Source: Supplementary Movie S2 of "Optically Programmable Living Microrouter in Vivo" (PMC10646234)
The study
The authors use scanning optical tweezers, a 1064 nm laser focus steered rapidly between programmed points, to act on red blood cells inside blood vessels of living, anaesthetised adult zebrafish. They want to know whether the animal's own cells can serve as building blocks of a micromachine.

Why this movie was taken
It belongs to the tests of how individual red blood cells, and groups of them, respond to programmed laser patterns. Imaging is transmitted white light through a 60x water-immersion objective in the tail; there is no fluorescent marker, so grey levels are not a reporter. The laser is not visible in the frames supplied. The movie appears to join several clips: the first frame has one central cell, the last has five cells in the middle of the field. Black bars at the sides are not data. No clock or scale bar is seen in these two frames; the camera recorded at up to 60 frames per second, but playback speed is not stated. The authors' simulations take red blood cell diameter as 8.6 µm.

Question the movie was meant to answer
How do the red blood cells behave, in position and orientation over time, under the programmed laser patterns, alone and in groups?

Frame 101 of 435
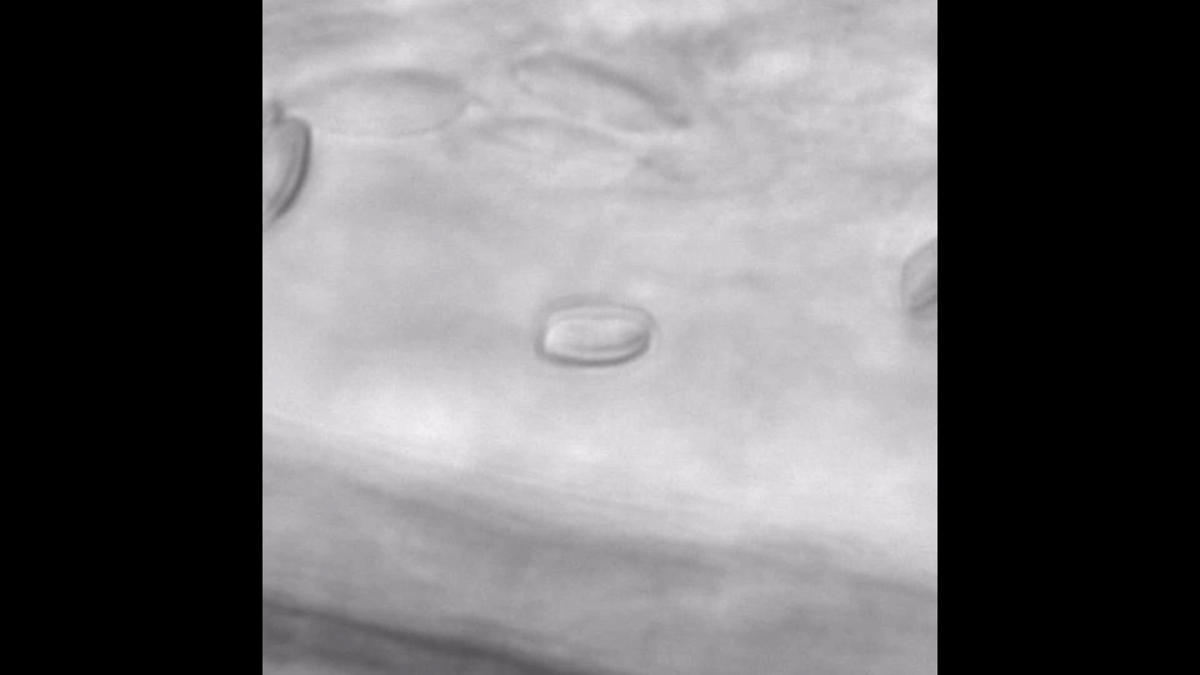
The system is a blood vessel in the tail of a living adult zebrafish, where an endothelium-lined wall encloses plasma and red blood cells. Fish red cells are flattened, nucleated, haemoglobin-filled ellipsoids; normally heartbeat-driven flow carries them and shear tumbles or aligns them as they deliver oxygen. Their cytoplasm refracts light more strongly than plasma, so a focused laser can draw a cell in. Because the cell is flat and elongated, the trap can also exert torque: such cells tend to turn edge-on to the viewer, with the long axis following a line of scanned trap points. The experiment asks how far a programmed pattern can override flow and set the position and orientation of one cell, then of several.

Here one red cell lies isolated in the lumen, well clear of the oblique lower wall. Its narrow, thick-rimmed profile suggests a tilted or nearly edge-on disc, its long axis not quite parallel to that wall. Two other cells, cut off by the field edges, lie at steeper angles, so the cells share no common alignment. The fainter ovals along the upper side may be out-of-focus blood cells or wall cells. The central cell's sharp outline suggests little motion during the exposure, but one frame cannot tell whether it is trapped or drifting in slow plasma.

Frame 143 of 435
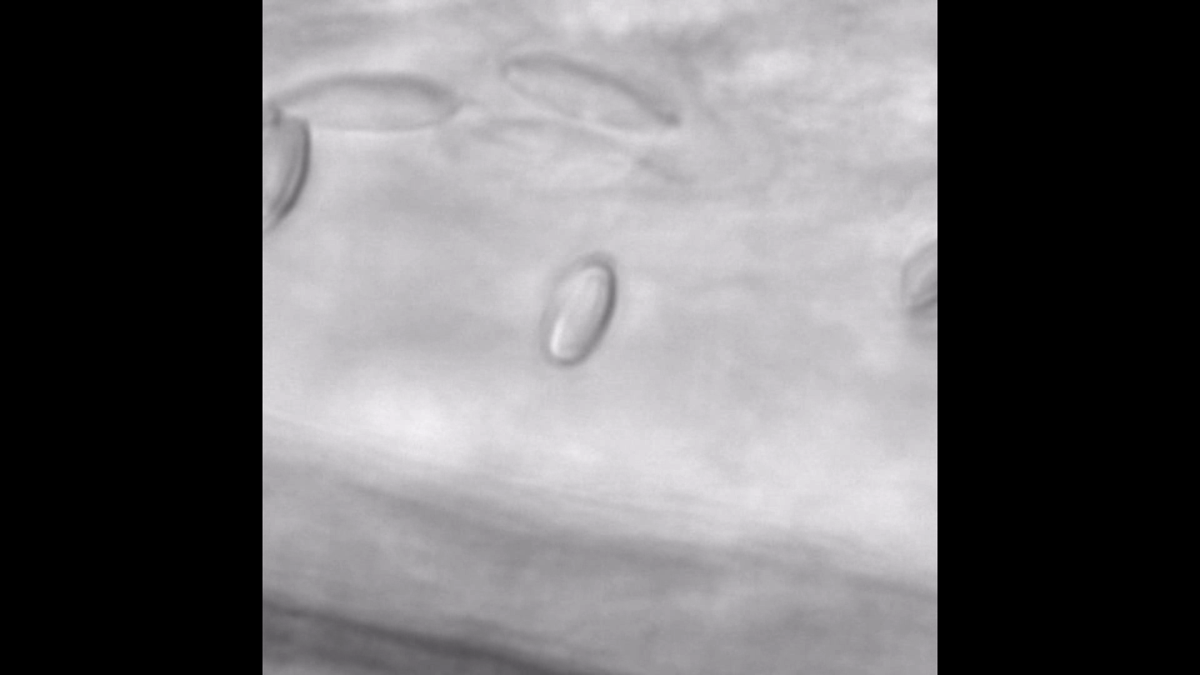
The red cell is turning clockwise while staying in almost the same part of the lumen, and its direction can be followed from one frame to the next. Its long axis advances at a nearly steady 15 degrees per frame and completes about 1.8 turns. Its centre also traces a small loop, once per turn, with a radius near a quarter of the cell's length. The cell therefore swings about a point nearer one end rather than its midpoint.

This resolves the earlier doubt: the cell is very probably trapped, with a rotating scan pattern continually pulling its long axis round. At this scale plasma viscosity damps inertia, so sustained turning needs continuous torque. Shear tumbling is unlikely: the cell is not carried away, and the two edge cells hardly move or turn. Its profile is narrow when upright and broader when lengthwise, in each half-turn, suggesting it also rolls or tilts; its length stays similar, so there is no clear sign of stretching.

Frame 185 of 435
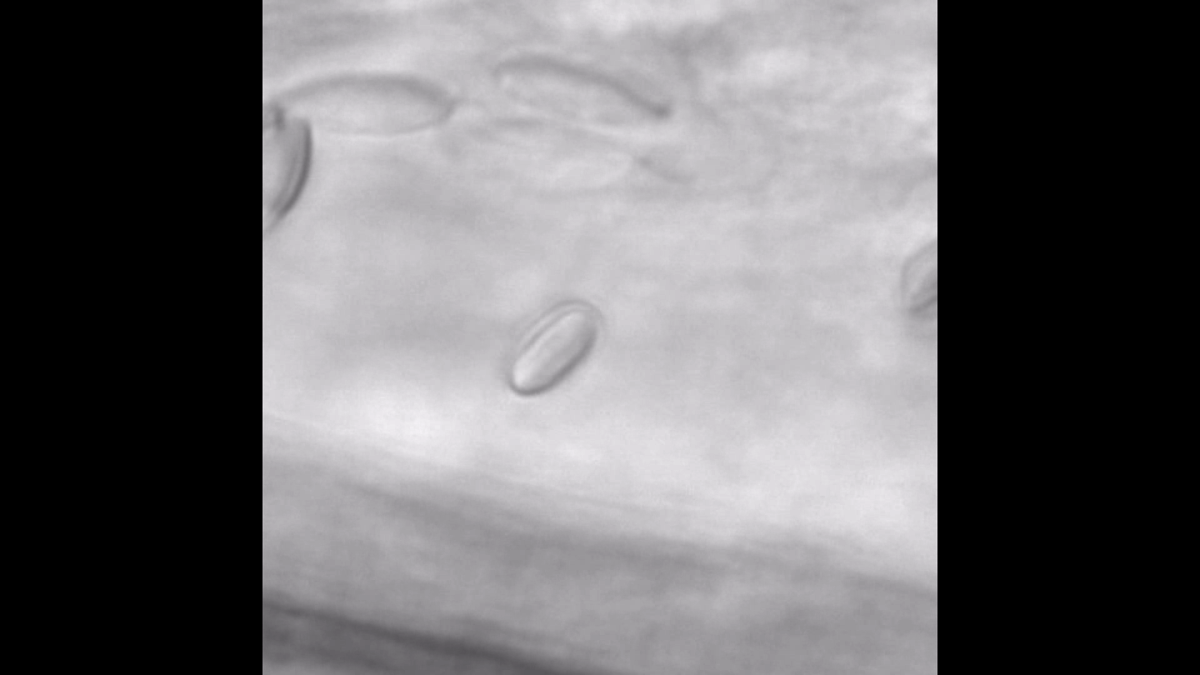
The red cell keeps turning clockwise for about a sixth of a turn, then reverses at frame 148 and rotates anticlockwise for the rest of this interval. It lies lengthwise at the switch, and its axis climbs back the way it came within one frame, without a visible pause. From there the axis and the centre's small loop both advance anticlockwise, adding up to about 1.6 turns.

The speed is nearly the same in both directions, close to 15 degrees per frame, which fits a trap pattern reversed by program. Plasma drag leaves no spin to coast through, so the cell can follow the new torque almost at once. Flow is an unlikely cause, because the neighbouring cells stay almost still and this cell gains no lasting displacement.

The cell keeps its length while its outline narrows or turns blunt, consistent with tilting more than stretching. In other non-mammalian red cells, a marginal band of microtubules helps preserve the flattened ellipsoid; it may do so here.

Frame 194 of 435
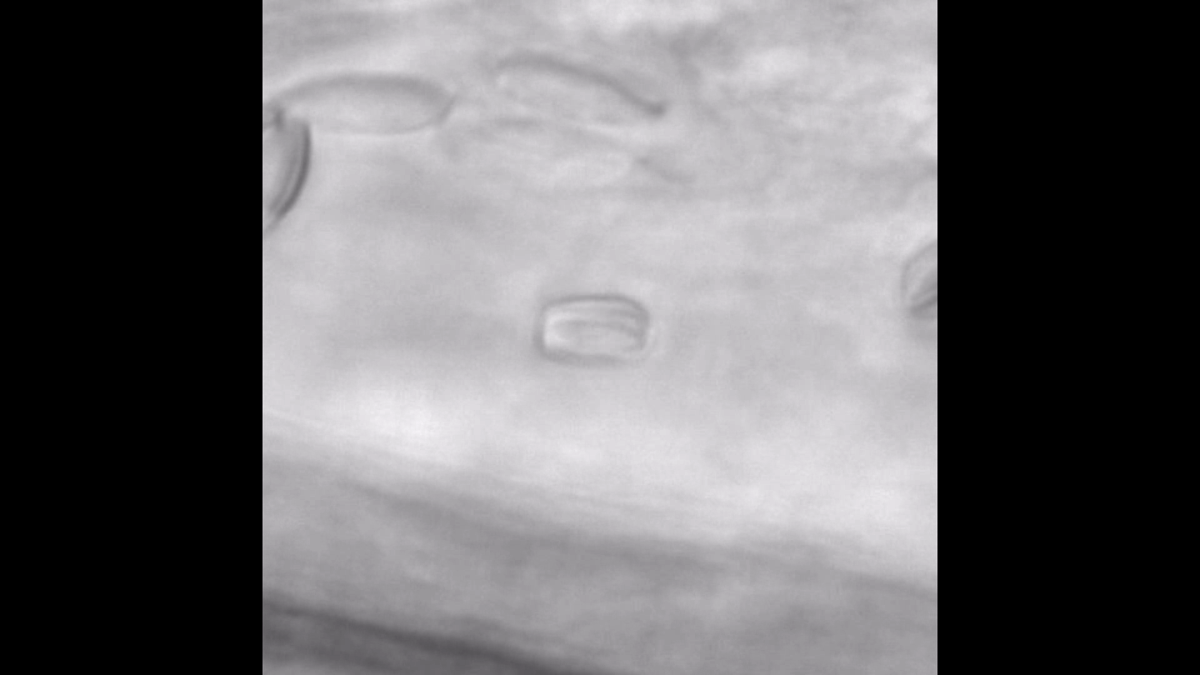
The red cell is still rotating anticlockwise under the trap. Its long axis passes from oblique through upright to lengthwise, about three-eighths of a turn at a fairly even rate, without a clear stall. One end, the longer arm, sweeps around a point nearer the other end, so the cell's centre follows an arc. The trap therefore probably holds the cell off-centre while the scanned pattern carries its axis round.

The profile also changes with orientation. It is narrow when upright, then broadens by roughly a third with little loss of length as the axis becomes lengthwise. The same broadening came with lengthwise orientations in earlier turns, in both directions, so it belongs to this part of the cycle and does not build up. The flat cell is probably rolling about its long axis and showing more of its face, so the trap's edge-on hold seems less complete here; some bending cannot be excluded. Uneven optical force along the pattern could cause this. The neighbouring cells stay put, arguing against flow.

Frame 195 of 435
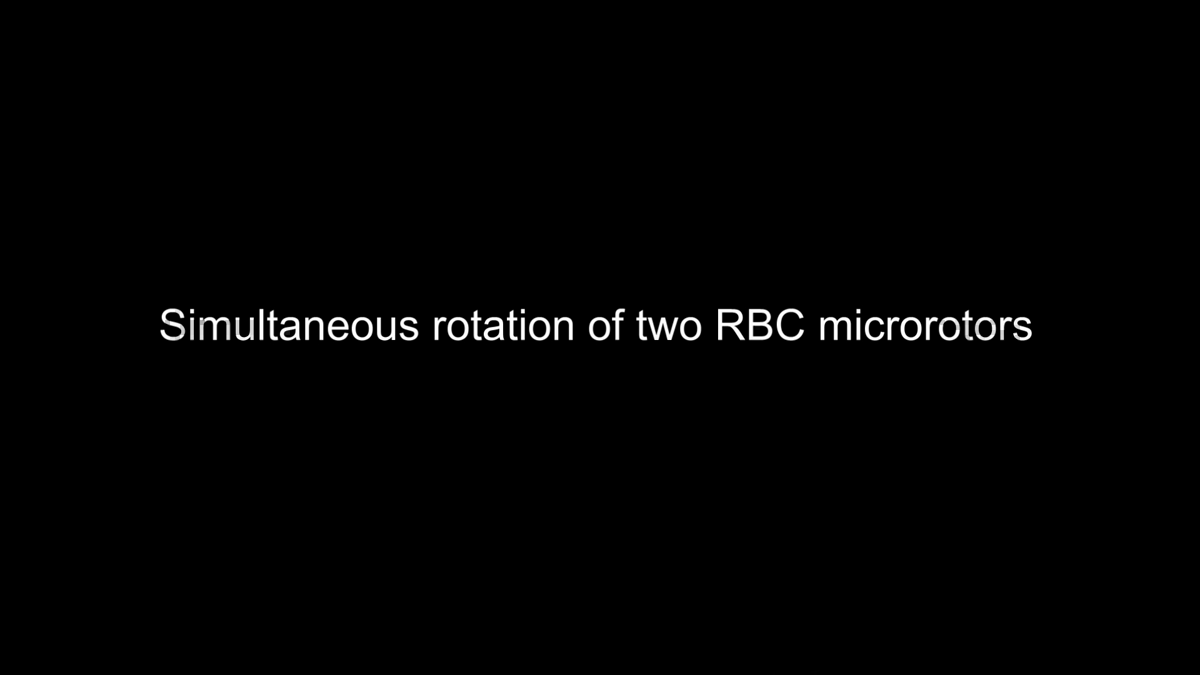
No living cell is visible at this step: a title card ends the single-cell clip and announces "Simultaneous rotation of two RBC microrotors". The first cell was still trapped, lying lengthwise, in its last view, so the cut says nothing about whether it stopped, was released or kept turning. The authors' word "microrotors" does support the reading that its rotation was driven by the laser pattern rather than by shear in the plasma.

Two red cells pose a harder test. One steered focus would probably have to divide its dwell time between them, giving each less average force to resist viscous drag and any residual flow. Each turning cell also stirs the plasma around it, so close neighbours could disturb each other's position or angle. Independent control would show as two cells that hold their places and keep to their own programmed rates and directions. The next clip may use other cells or another vessel, so positions should not be carried over.

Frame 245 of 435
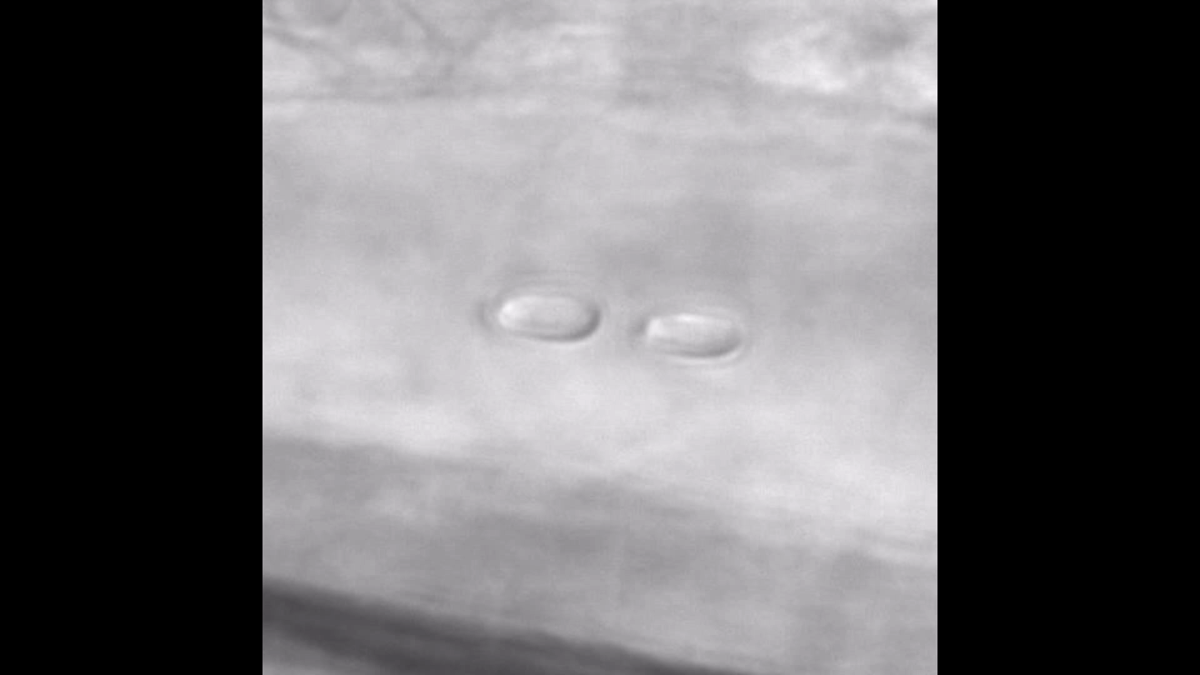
Two red cells now lie in the lumen of what looks like another vessel or region, almost end to end and nearly parallel. Their shared axis roughly follows the lower vessel wall, so this matched orientation could come from two scan patterns in phase, but residual flow can also align elongated cells. This single view of the pair shows no rotation yet, and with no other blood cells clearly visible in the lumen there is no neighbour to reveal flow.

The cells' centres sit about 1.4 cell lengths apart, roughly 12 µm if each is near the 8.6 µm used in the simulations. Cells turning about their midpoints would therefore clear each other, though off-centre swinging like the first cell's could bring their ends closer. The plasma gap is narrow enough that each turning cell would probably stir the other. Both profiles are about twice as long as wide, suggesting tilted discs rather than a strict edge-on hold, with no clear sign of stretching.

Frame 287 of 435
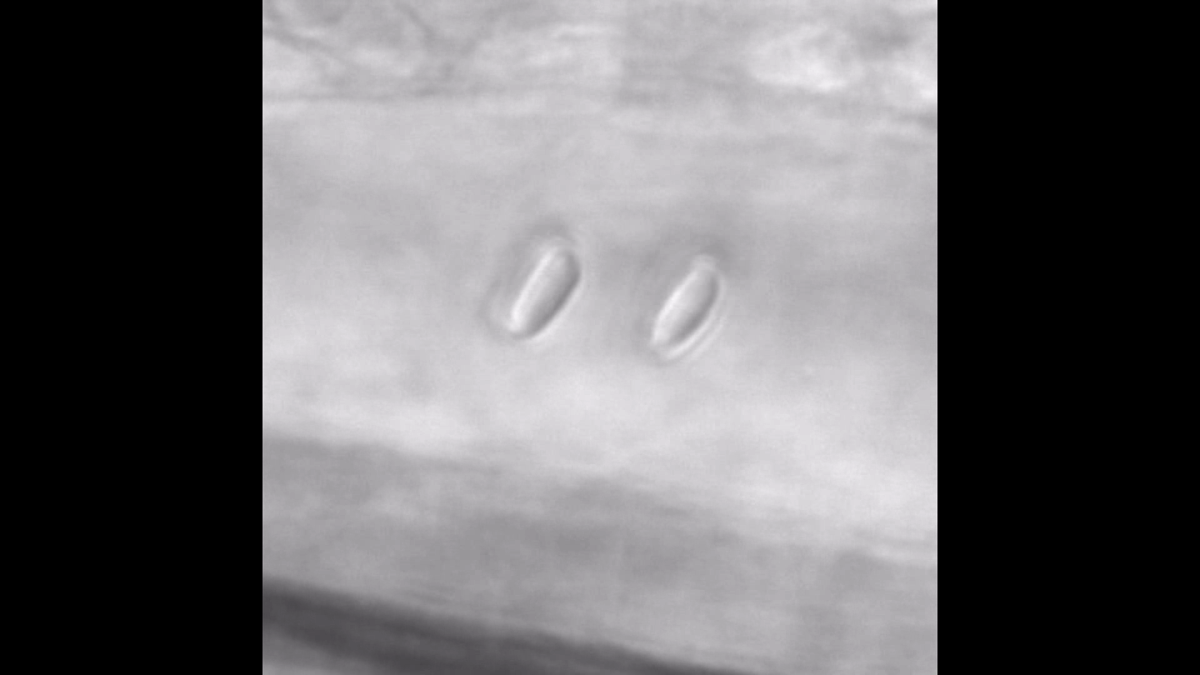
The two red cells are turning clockwise together at the same rate, while each stays in its own part of the lumen. Their long axes remain nearly parallel throughout and advance by about 15 degrees per frame, making about 1.8 turns with no reversal. Each centre traces a small loop once per turn, offset toward the same end. Both cells therefore swing off-centre, like the first microrotor, and at almost the same speed.

This makes flow alignment unlikely as the explanation for their earlier matched pose: two identical scan patterns, run in phase, are probably driving them. Free rotors spinning the same way in viscous fluid orbit each other [PMC10336088], yet the spacing and direction between these centres hardly change, so trapping probably outweighs the drag each exerts on the other. Turning in phase also keeps their ends from meeting. The profiles narrow and broaden without clear lengthening, consistent with tilting. Matched motion does not yet show independent control.

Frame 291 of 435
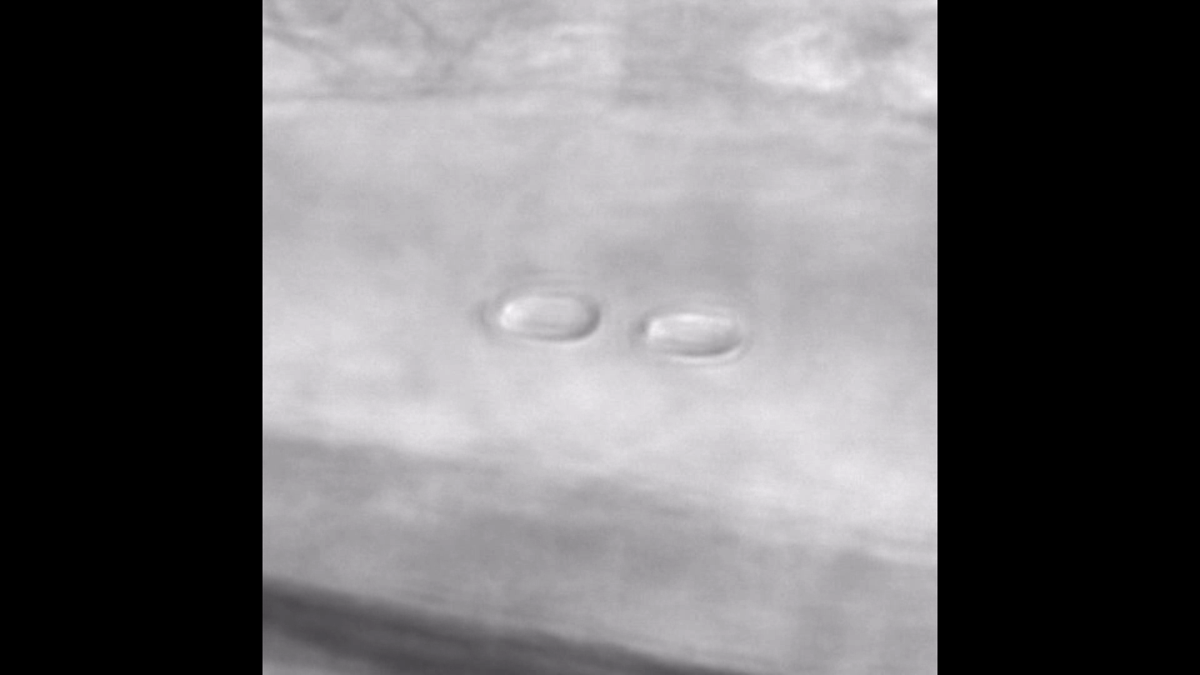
Both red cells are still turning clockwise in step. Their long axes swing from steep to just past lengthwise, roughly 65 degrees, without reversal. Smaller and larger advances alternate from one frame to the next and are shared by both cells, as they have been through this clip. This regular beat more likely comes from the movie's frame timing than from a cell slipping in its trap.

In each cell, the end nearer the upper wall sweeps down through a wide arc while the opposite end moves little, carrying the centre about a quarter of a cell length. Both are thus probably held off-centre in matching trap patterns.

As the cells come nearly end to end, the plasma gap shrinks to about 0.4 cell length, yet neither visibly lags, stalls or is pushed away. Trap torque seems to outweigh their hydrodynamic coupling here. Their lengths change little, so there is no clear stretching.

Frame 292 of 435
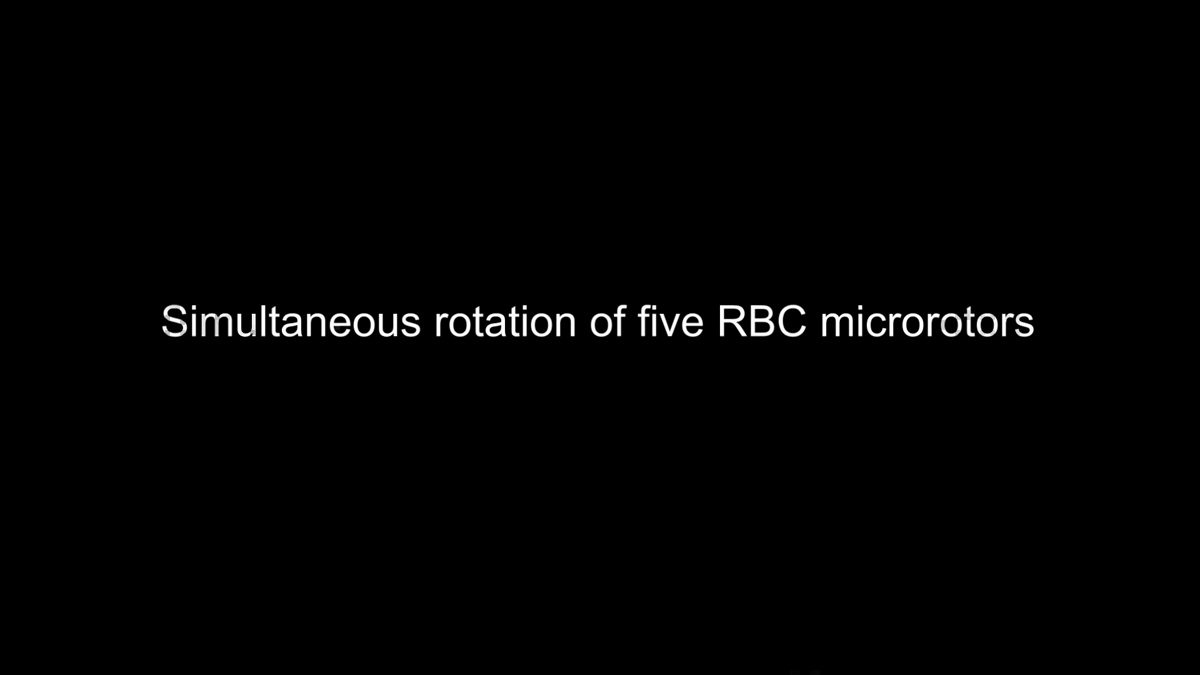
No living cell is visible at this step: a title card replaces the pair and announces "Simultaneous rotation of five RBC microrotors". Both cells were still held lengthwise in step in their last view, so the cut does not show whether they stopped, were released or kept turning.

Five red cells would strain the system in a new way. If one steered focus serves them all, each cell probably gets a smaller share of its time, and may drift or relax towards flow between visits. If all turn the same way, their stirring of the plasma adds up and would tend to carry the outer cells around the group. Weak control should therefore appear as a cell that lags, wobbles or leaves its place; good control, as five steady centres and matched or separately programmed angles. The next clip may show different cells in another vessel.

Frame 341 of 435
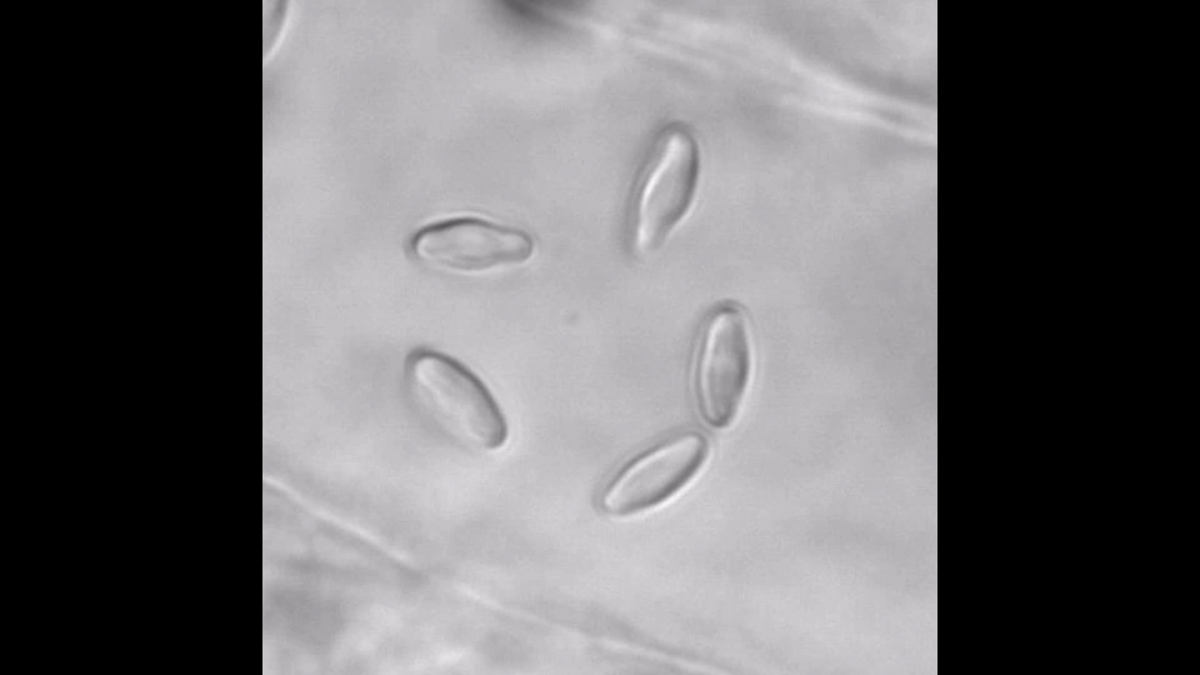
Five red cells now form a loose ring in the lumen between two oblique walls, probably in a different vessel. This single view cannot show turning, but free cells in flow rarely settle into such a ring, so it probably reflects five trap sites. Unlike the in-phase pair, their long axes point in different directions, three roughly along the ring and one nearly radial. Flow alignment is therefore an unlikely explanation; either each scan pattern has its own phase or some cells are not following theirs.

Neighbouring centres sit about 1.1 to 1.8 cell lengths apart. The closest two nearly meet tip to tip, so staggered phases or off-centre swinging could bring membranes into contact, and coupling through plasma should be strongest there.

Two cells have a thick middle and a tapered end. A nucleus bulging in a nearly edge-on cell could produce this, as could twisting or local deformation by uneven optical force.

